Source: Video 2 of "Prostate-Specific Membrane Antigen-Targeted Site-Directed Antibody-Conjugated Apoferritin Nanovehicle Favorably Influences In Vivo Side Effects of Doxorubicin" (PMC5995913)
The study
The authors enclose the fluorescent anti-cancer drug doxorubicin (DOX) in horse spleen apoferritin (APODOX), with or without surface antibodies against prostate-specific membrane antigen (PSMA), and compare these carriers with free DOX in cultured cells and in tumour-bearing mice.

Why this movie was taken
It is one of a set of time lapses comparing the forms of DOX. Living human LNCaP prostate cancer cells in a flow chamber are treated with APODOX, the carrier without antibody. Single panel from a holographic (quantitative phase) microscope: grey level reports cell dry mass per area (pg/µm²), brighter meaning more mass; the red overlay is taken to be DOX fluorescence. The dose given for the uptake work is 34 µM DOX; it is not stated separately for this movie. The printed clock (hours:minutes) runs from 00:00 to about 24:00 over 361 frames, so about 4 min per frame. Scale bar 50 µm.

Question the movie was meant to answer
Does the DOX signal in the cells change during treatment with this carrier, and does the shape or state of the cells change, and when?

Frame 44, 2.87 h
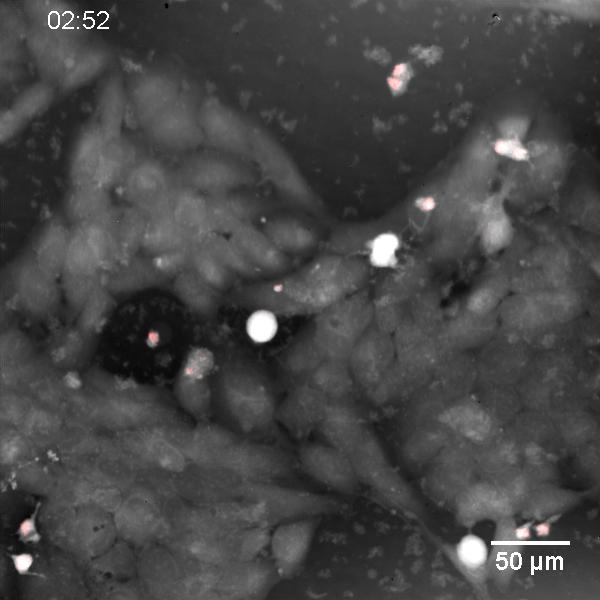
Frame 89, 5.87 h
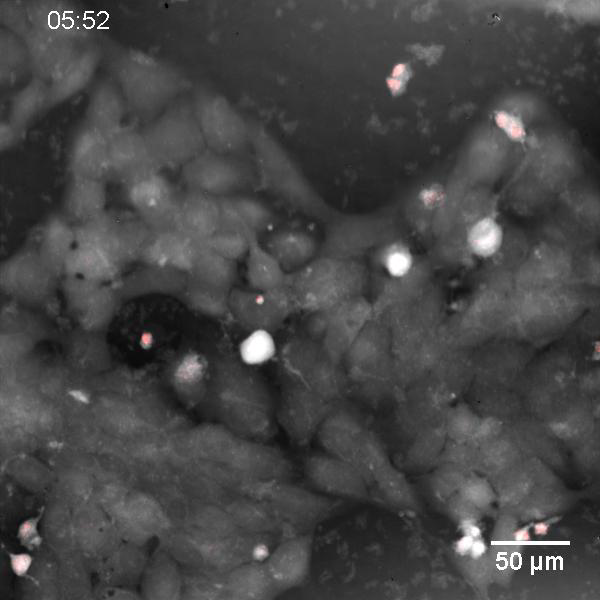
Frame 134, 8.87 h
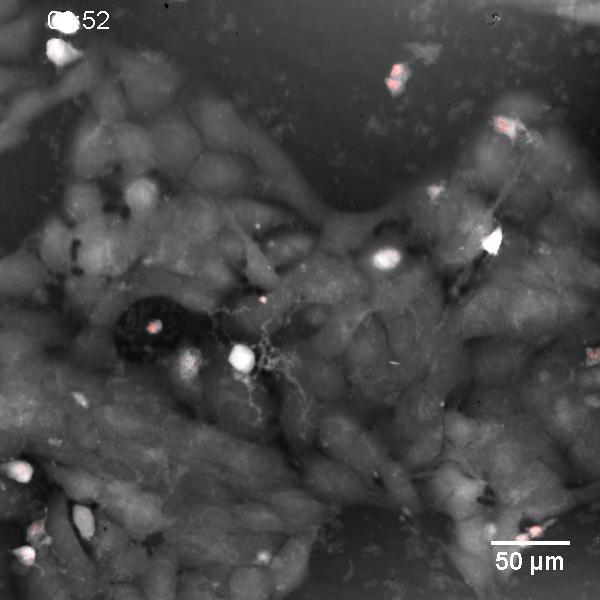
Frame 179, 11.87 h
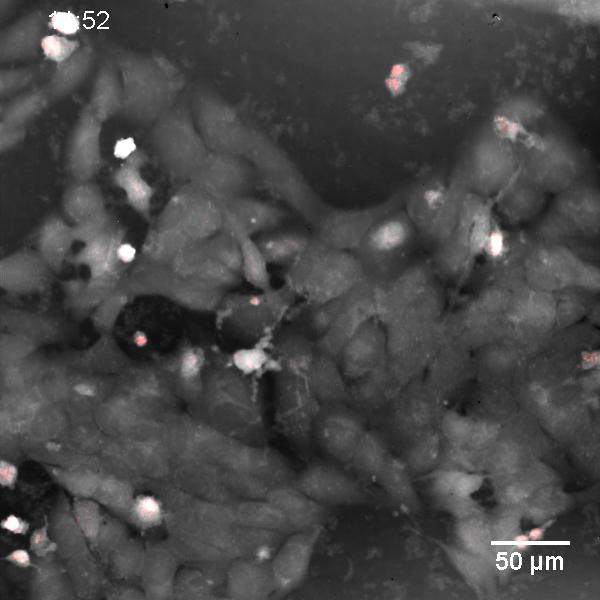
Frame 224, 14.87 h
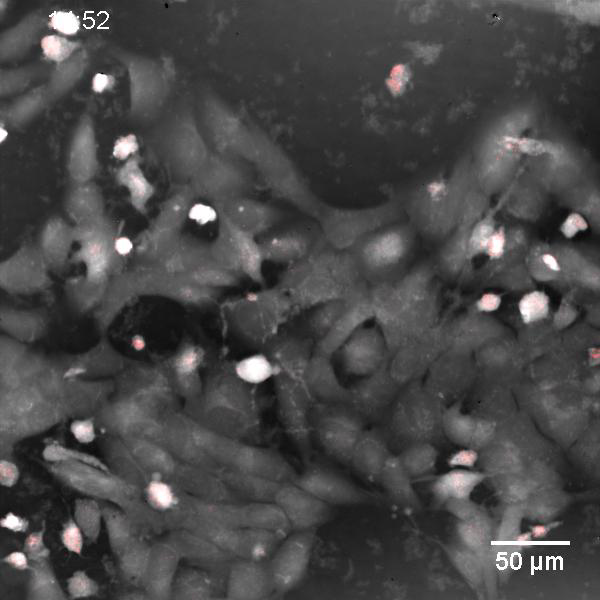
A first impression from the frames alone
A cell fragments, then recompacts into a smooth dense oval that persists for about 10 h. Seen: it is round by 02:36, puts out arms at about 06:08-06:24, recoils with beaded threads, looks like a fragmented cluster at 10:16, is partly recompacted by 10:56, and is a smooth oval from about 13:40 to 24:00. Only its rim can be read for DOX. Established: apoptotic fragmentation is usually followed by separate bodies or lysis, though recovery from early apoptosis (anastasis) is described. Inference: the apparent fragments may have been reversible blebs around an intact cell, or the cell slipped from mitosis and entered a long-lived rounded state.

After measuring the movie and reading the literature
A rounded cancer cell sprawls, then rounds again
One drug-treated prostate cancer cell balled up, threw out long beaded arms, collapsed into a lumpy sprawl that looked like falling apart, and then drew most of itself together into a smooth dense oval that was still there at the end of the movie; whether it was alive is not known.

What cannot be tested comes first: this movie has no death or chromosome marker, and both round phases are saturated, so survival, mitosis and mass conservation are open.

What is seen, in one cell: at the start it is already odd, a dense small body in a thin lamella with a moving lobe. At 2.3-2.7 h the lamella withdraws and the cell becomes a near-perfect sphere for 3.2 h. At 5.8 h it sends out two club-ended arms, which coil and bead as the body recoils. A branched beaded network lies over the neighbours for hours. At 9.9-10.6 h the body collapses into a lumpy sprawl, then gathers again into a smooth oval by about 15 h, still present at 24 h.

"Fragments" is too strong. The main lobes look joined in the 19 of 20 frames viewed between 146 and 165, and successive masks overlap by at least 0.54, so the oval is the same object. A few isolated beads nearby may have been shed.

The grey sum cuts both ways. Against 7-9 h it dips 17% at 10.2 h and returns by 14.6 h; against 5.8 h the fall is 31%, with part regained. A burst cell in Video 4 lost a similar 34% but regained nothing. The measure also falls when a neighbour flattens. So regain separates the two cells better than loss, and neither is decisive.

Of six cells I examined that went from sphere to lobes, four regained a round outline (one perhaps by overlap, one leaving material behind) and two did not. These were chosen by eye and are not a rate. No other cell viewed repeated the long-armed sequence.

I favour a largely intact cell that changed shape reversibly, at about 0.6. A disturbed mitosis is a plausible but untested cause. Slow apoptosis ending as a dense corpse remains the main rival, at about 0.3. The late oval moves more per frame than most bright bodies, but hardly drifts and is tethered to contracting neighbours. Its DOX signal is ordinary.

The source paper gives population timing and mean fluorescence only. The nearest opened paper, PMC6994697, uses the same line, drug and microscope type and describes intense blebbing followed by rupture. What is left as new is a single well-resolved example, a caution against judging death from one lobed frame.

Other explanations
1. Slow apoptosis with vigorous blebbing ending as a dense corpse, about 0.3. For: dense start, beaded threads, isolated beads, 31% fall in grey sum from 5.8 to 10.2 h, final dense form. Against: smooth sphere for 3 h, regained smooth outline and rising grey density, no swelling or lysis in the next 10 h. A dying cell that contracts again is not excluded.
2. True anastasis (recovery after executioner caspases), about 0.04. No marker, drug not known to be removed, no return to spread shape.
3. Neurite-like (neuroendocrine-like LNCaP) state, about 0.05; no marker.
4. Another cell took its place: rejected by overlap.
5. Display, focus or saturation artefact: rejected for the shape sequence; saturation does limit mass.

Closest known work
Nearest opened: PMC6994697 (passages): Q-PHASE, LNCaP, 0.1 µM doxorubicin; dense, intensely blebbing cells followed by membrane rupture. Same: line, drug, microscope type. Different: no re-formed smooth rounded state in the passages read.
PMC5655817 (passages): anastasis, recovery from shrinkage and blebbing after toxin washout, to a near-normal shape. Here the cell stayed round.
PMC3006339 (passages): slippage versus death in mitotic arrest, kinesin-5 inhibitor, other lines; no such shape sequence in the passages read.
PMC4490561 (abstract only): beads-on-a-string protrusions in apoptotic monocytes, beads often shed. 
PMC6721694 (abstract only): cytokinesis failure and slippage in heated cancer cells.
PMC12750452 (abstract only): mitotic cells deforming continuously when the cortex is destabilised.
Left as new: one resolved example of sprawl and recompaction under APODOX, with no mechanism.

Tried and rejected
Another cell in its place: rejected. Complete break-up into separate bodies: not seen by eye, but small isolated beads are present and connectivity was not computed. Large mass loss: not settled (17% or 31% depending on baseline). Special DOX exclusion: not supported. Mass conservation over 2.6-24 h: untestable (saturation, neighbours). Motion as proof of life: inconclusive. No tool calls remain for further tests.

